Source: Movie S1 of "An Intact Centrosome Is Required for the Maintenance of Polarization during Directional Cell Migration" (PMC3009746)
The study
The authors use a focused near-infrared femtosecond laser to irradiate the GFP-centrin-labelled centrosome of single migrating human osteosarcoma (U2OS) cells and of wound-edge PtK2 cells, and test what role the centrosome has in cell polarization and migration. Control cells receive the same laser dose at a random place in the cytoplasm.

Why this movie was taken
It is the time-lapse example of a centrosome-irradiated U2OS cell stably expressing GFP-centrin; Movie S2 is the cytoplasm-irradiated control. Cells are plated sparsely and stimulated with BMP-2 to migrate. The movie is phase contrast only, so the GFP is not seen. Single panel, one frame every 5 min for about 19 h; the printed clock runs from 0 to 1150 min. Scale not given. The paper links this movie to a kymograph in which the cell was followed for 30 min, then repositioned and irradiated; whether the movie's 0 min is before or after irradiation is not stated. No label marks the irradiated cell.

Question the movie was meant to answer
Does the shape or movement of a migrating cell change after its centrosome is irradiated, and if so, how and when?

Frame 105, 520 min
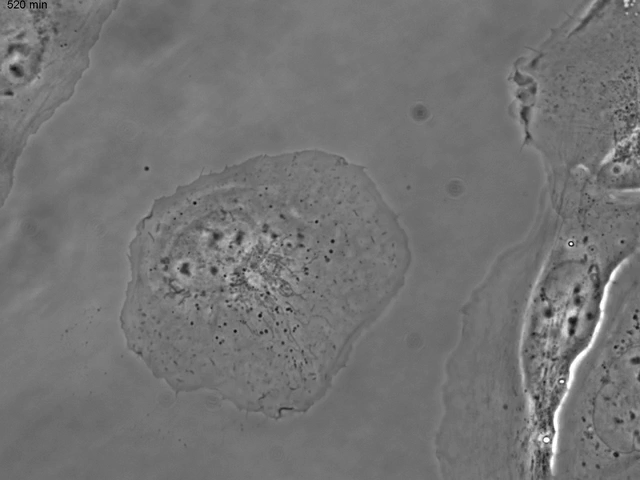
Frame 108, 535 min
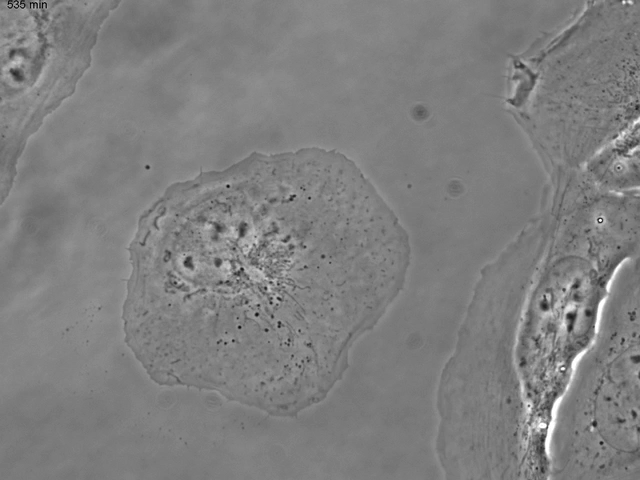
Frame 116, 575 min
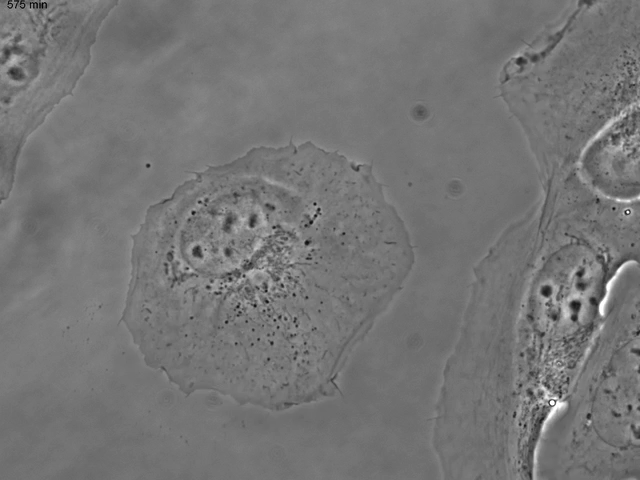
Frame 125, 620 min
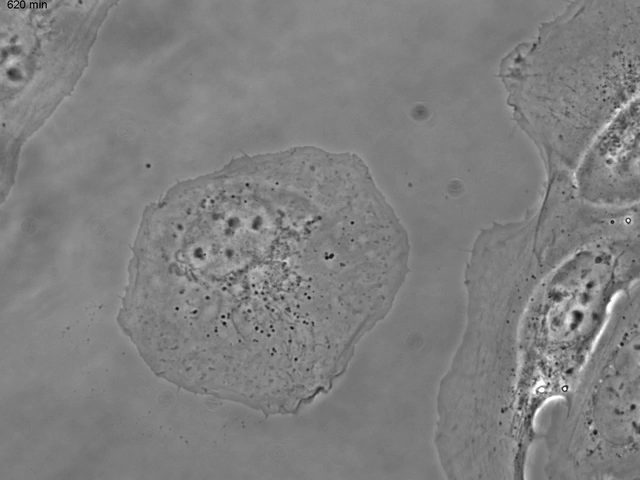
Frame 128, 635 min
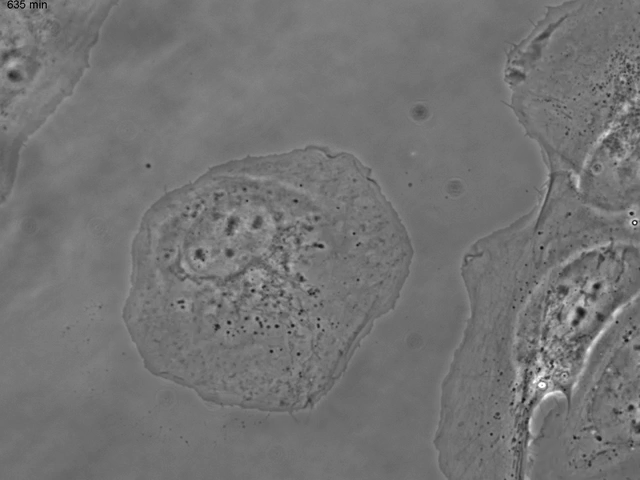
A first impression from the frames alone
A compact pale focus with radiating threads appears hours after the probable irradiation and stays beside the nucleus. At 65-205 min thread-like organelles mainly encircle the nucleus, with an array reaching to one side. From about 460-490 min a small pale spot beside the nucleus becomes the centre of radiating threads, clearest at 520-555 min. A similar spot recurs in the same place relative to the nucleus at 850-1080 min. Mitochondria and granules usually follow microtubules, so this looks like a radial organizing site in a cell whose centrosome was probably irradiated. It could be a Golgi-based centre, a surviving or regrown centrosome remnant, or a cell centre that existed earlier but was hidden by the ring. If a radial array did reform, it was not enough to restore a front over the next 10 h, so array geometry and polarity would be separable.

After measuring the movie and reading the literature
Pale organelle hub in a rounded, lasered cell
In one cell that lost its front after its centrosome was probably lasered, a small pale hub becomes distinct beside the nucleus about seven hours later and stays for about ten hours while the cell remains round and still, but whether the hub is new or organizes the cell's internal tracks was not tested.

What the claim would need cannot be run: GFP-centrin, microtubule or Golgi imaging, a focal series, or a second irradiated cell. The evidence is one unlabelled cell, 1 of 1.

The cell loses its front and rounds up after irradiation, which the paper's kymograph places at 30 min. Until about 245 min its organelles ring the nucleus; they then pile over the right half of the nucleus, and from about 455 min a compact pale spot stands at its lower right. The spot is real. Its contrast is about twice that of surrounding sites, and in an unseeded ranking it is among the three brightest blobs in 111 of 126 frames at 455-1080 min. It is continuous there, but not detectable after 1085 min (top three in 4 of 14 frames).

The radiating threads are weaker. They are plain by eye at 480-555 min, yet the alignment measured in even frames (0.156 vs 0.015) vanished in odd frames (0.040 vs 0.041). At 750-845 min the alignment held (17 of 20 frames above background). Overall 85 of 126 frames exceed background, and some periods show nothing.

When the spot began is not settled. Tracing it backwards leads to a pale feature present at 275 min, which might be the same centre lying over the nucleus or just pale nucleoplasm. Because the nucleus moves up and left as the spot becomes clear, an old centre may simply have been uncovered. The centrosome may also have survived in part: the paper counted fragmentation as success and checked only within 30 min, in other cells. A vacuole is possible late in the movie. The control movie cannot help, since a vacuole dominates the same region.

Throughout, the cell stays nearly round and its centroid barely moves. The authors already report a radial array without polarity and no recovery in 20 h, and Fig 10F shows a round non-polarized cell with a focused tubulin array, treatment not stated. Pericentriolar clouds forming after laser ablation are also known. What remains is modest: a dated, live example of a central pale spot coexisting with lost polarity for about 10 h in one cell. That an array re-formed, and that it was insufficient for polarity, is untested. Staining irradiated and control cells for pericentrin, Golgi and tubulin at 8-19 h would decide it.

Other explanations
1. Uncovering of an existing centre (about 40%, inside the best explanation): the spot emerges from material over the right half of the nucleus as the nucleus moves away, and traces back to 275 min. Against: the back-trace may follow nucleoplasm. 2. Incomplete ablation: about 20%, overlapping. Marker loss was 94% in other cells, and 'success' included fragmentation of the signal (Fig 1 legend); this cell's centrin is not shown. Against a complete miss: it lost polarity. 3. Vacuole or other phase-bright inclusion: about 25%, mainly at 935-1080 min when the spot is brightest (0.31); the vacuole in S2 shows one can sit there. Against: S2's vacuole has no thread fan. 4. Cell-cycle Golgi compaction without centrosomes: about 10%; in PMC7290758 it occurs around mitosis, and this cell does not divide. 5. Focus or noise artefact: under 5% for the spot; the measured radial pattern at 500-555 min could be chance.

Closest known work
Nearest: PMC3009746 (source, opened): radial array without polarity after irradiation, and a focused array in a non-polarized cell (Fig 10F). Next, PMC9014216 (review, opened at passages): laser removal of centrioles in S-phase-arrested CHO cells is followed by a gamma-tubulin/pericentrin cloud, then centrioles; similar in human cells. Same possible event, but with markers and no polarity readout; its timing of several hours is from memory. PMC9307276 (opened at passages): a compact centre without centrioles forms in RPE1 cells mainly when AKAP450 and CAMSAP2 are lost; in wild type, material goes to the Golgi. PMC7290758 (opened at passages): Golgi compacts and spreads without centrosomes. PMC6369537 (opened at passages): acentrosomal RPE cells lose polarity. PMC5898915 (abstract only): endothelial cells polarize without centrosomes. Left as new: only the late, dated, live appearance of a phase-pale spot in 1 cell.

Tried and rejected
Whole-region radial searches failed to find even the visible aster; they count neither way. A check gave no output. Outlines from a clipped crop were replaced. Rejected: that the spot vanishes and recurs at 850 min. Withdrawn from my first draft: persistence to 1150 min (fails at 1085-1150 min) and measured support for the aster at 500-555 min (not repeated in odd frames).

